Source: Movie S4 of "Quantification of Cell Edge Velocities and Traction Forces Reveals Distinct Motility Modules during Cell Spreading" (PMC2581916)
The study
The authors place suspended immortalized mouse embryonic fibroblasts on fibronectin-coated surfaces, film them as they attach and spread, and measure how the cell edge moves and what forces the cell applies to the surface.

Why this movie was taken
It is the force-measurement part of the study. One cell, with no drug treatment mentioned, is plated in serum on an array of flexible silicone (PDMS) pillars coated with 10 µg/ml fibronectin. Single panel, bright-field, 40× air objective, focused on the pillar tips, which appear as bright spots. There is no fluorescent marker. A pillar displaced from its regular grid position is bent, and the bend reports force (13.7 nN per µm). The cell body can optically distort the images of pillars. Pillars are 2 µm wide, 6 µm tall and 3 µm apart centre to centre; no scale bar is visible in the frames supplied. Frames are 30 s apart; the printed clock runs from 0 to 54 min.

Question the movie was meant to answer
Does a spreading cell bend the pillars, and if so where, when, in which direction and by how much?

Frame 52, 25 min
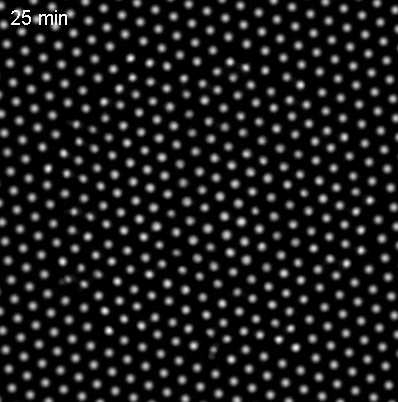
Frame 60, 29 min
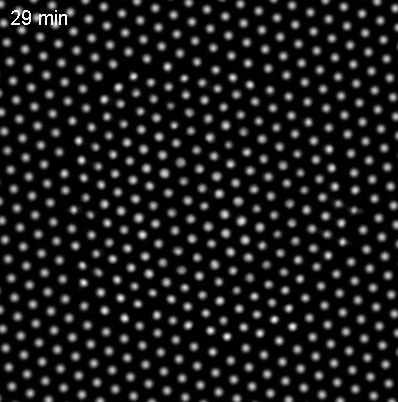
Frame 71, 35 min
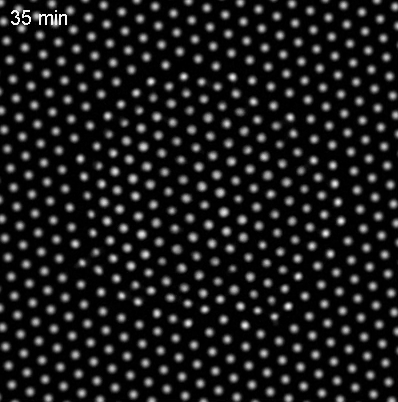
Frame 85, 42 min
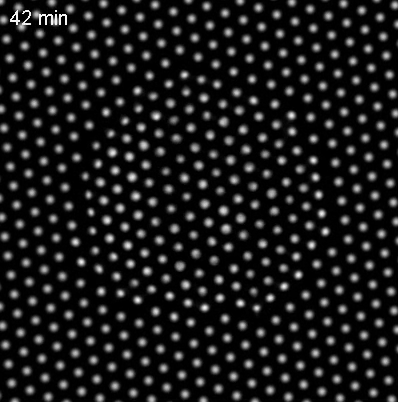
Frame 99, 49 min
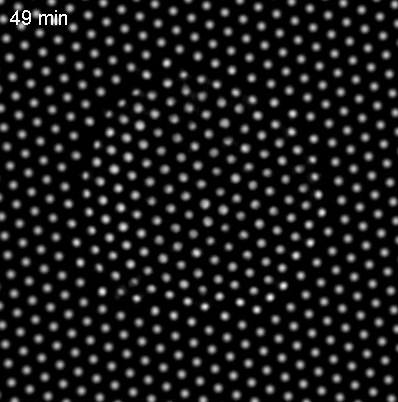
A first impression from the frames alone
Summed pull falls in proportion to ring size, so force per length of edge stays nearly constant. Seen (note measurements): summed pull is about 600 nN with the ring near 49–51 µm, 500 nN at 44 µm, 460 nN at 40 µm and 430 nN at 38 µm. Divided by ring circumference, this is roughly 3.6–3.9 nN per µm throughout. Inference: mechanically, a rim cable of constant line tension would pull harder per length as the radius shrinks and keep the sum constant, whereas a sheet of constant cortical tension, or a fixed load limit per contact, would give the observed scaling. The last minutes depart from it: the sum returns to about 500 nN while the ring stays near 39 µm. The sum counts only strongly bent posts, so the threshold could help create the proportionality.

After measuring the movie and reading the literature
Cell pull falls roughly as its ring shrinks
In the one fibroblast filmed on pillars, the ring of bent pillars moved inward after peak pull, releasing outer pillars and bending inner ones about as hard, so total pull fell roughly with ring length, but what sets the force was not tested.

This is one cell in one movie, and cause was not tested: there is no force-independent edge marker, no myosin readout, and no unloaded image after detachment. Within those limits, the ring of inward-bent pillars does shrink after peak pull and total pull falls. My tracking of about 470 posts reproduces the shape of the paper's force curve.

The strict law fails in time. From 24 to 28 min the ring loses 13% of its length while inward pull stays flat; pull then falls faster than length; after 39 min length is fixed while pull dips and recovers by about 6%. The overall exponent is 1.33 with standard error 0.65. A constant total fits worst, but length, elapsed time and area fit similarly. Force changes in separate edge sectors do not follow their length changes.

The ratio also depends on each post's rest position. Before the big pull, rim posts already lean inward by about 1-2 nN. With a zero from uncovered posts and pre-spreading frames, and no threshold, pull falls from 801 to 615 nN and force per length is 5.3, 6.1, 5.3 and 5.5 nN/um at 24, 28, 39 and 54 min. Synthetic rims show that with a correct zero a threshold does not create proportionality, whereas a wrong zero distorts the scaling.

The clearest result is at single posts. Of 71 strongly loaded posts at 24 min, 52 were released by 39 min, each letting go in about 1.5 min; 65 were then loaded, 9 shared. Release holds for cutoffs from 2.5 to 6 nN, although the overlap varies with cutoff. Without any cutoff, the effective number of load-bearing posts falls 20%, close to the 23% fall in ring length, while load per post is 6.3 then 6.2 nN. Against this, the count above 4 nN falls only 8%, the biased zero gives a 17% fall in load per post, and from 39 to 54 min load per post rises 11%.

Constant cortical tension or a fixed load per contact would fit 24-39 min better than a constant-tension cable alone; they are not separated, and loss of contractility coinciding with retraction is not excluded. Local curvature does not decide.

The paper plots the decline, calls it gradual relaxation, and shows the smaller ring in Fig. 6A; I found no length normalisation or handover. Size-dependent force is known between cells (PMC9989885); what remains is the within-cell handover. The nearest scaling papers were not readable.

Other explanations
1. Coincident time courses: contractility or adhesion declines while the cell separately retracts. FOR: a line in time fits nearly as well (0.056 vs 0.048), timing mismatch, late force change at fixed length. AGAINST: threshold-free load per post is unchanged between 24 and 39 min. About 35%. Deciding test (myosin reporter or graded inhibition in several cells) cannot be run here.
2. Constant-tension rim cable (fixed total) as sole cause. FOR: inward sum flat in frames 49-57. AGAINST: sum then falls about 25%; load per post does not rise 30% by 39 min as it would. Local force per length ranks with curvature (mean rho about 0.48), but a synthetic uniform rim gives median 0.29 (5-95% -0.19 to 0.67) and a synthetic cable 0.62, so this test does not decide. About 10%; a sheet plus cable mixture remains open.
3. Area scaling: residual 0.065 against 0.048, not excluded. About 10%.
4. Threshold creates the proportionality. In synthetic constant-total rims with a correct zero, cutoffs of 2.5-6 nN gave exponents -0.3 to -1.9, the opposite direction. A biased zero turned constant total into 0.4-0.6 at cutoffs 0-2.5 nN, and a length law into about 2.0-2.4. So the zero, more than the threshold, distorts the scaling; the fall survives correction.
5. Lensing by the cell body: strong under the round early cell, mainly inside about 15 um; it may contaminate inner rim posts but is unlikely to produce the release of outer posts.

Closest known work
Nearest opened: PMC9989885, Andersen 2023 (opened in part): NIH 3T3 cells on 500/1000/1500 um2 discs have baseline strain energy 0.08/0.26/0.45 pJ, force at the periphery, a setpoint that depends on cell size, and a contractile-sheet model. Same: force rises with size. Different: between cells on fixed patterns, and energy rather than force per length. Left as new: within one retracting cell, post-by-post handover at similar load. PMC2581916 (source, opened): same cell and force decline, no normalisation. PMC4352062 (opened in part): contour and line-tension models. PMC6927661 (opened in part): Potts-model forces from edge tension and pressure. PMC13192779 (opened in part): fibroblast traction states with shape metrics; no scaling found in the passage returned. Leads not readable here: Mertz 2012 PMC4098718, Oakes 2014 PMC4142236, Reinhart-King 2005 PMC1366566, Lemmon and Romer 2010 PMC2966001. From general knowledge, unchecked, Mertz reports apparent surface tension in large colonies, close to the reader's idea.

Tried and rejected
Frames 30-37 as zero: already loaded; with it load per post falls 17% and handover persists (37 of 53 released). Undistorted ideal lattice: static residual 0.34-0.58 px. Summing inward force over all posts with the biased zero: apparent outward bending in the interior drives the exponent to about 2. Pillar brightness as independent edge: weak peak only, not used. Curvature test: real rho within the uniform-rim null. Sector exponents 0.08-2.34, median 0.69; sector force change against sector length change rho 0.08, against a local length law. Mean of a top-ranked set whose size is scaled to perimeter stays at 7.8-8.3 nN, but it builds length into the measure, so it is not used as evidence.

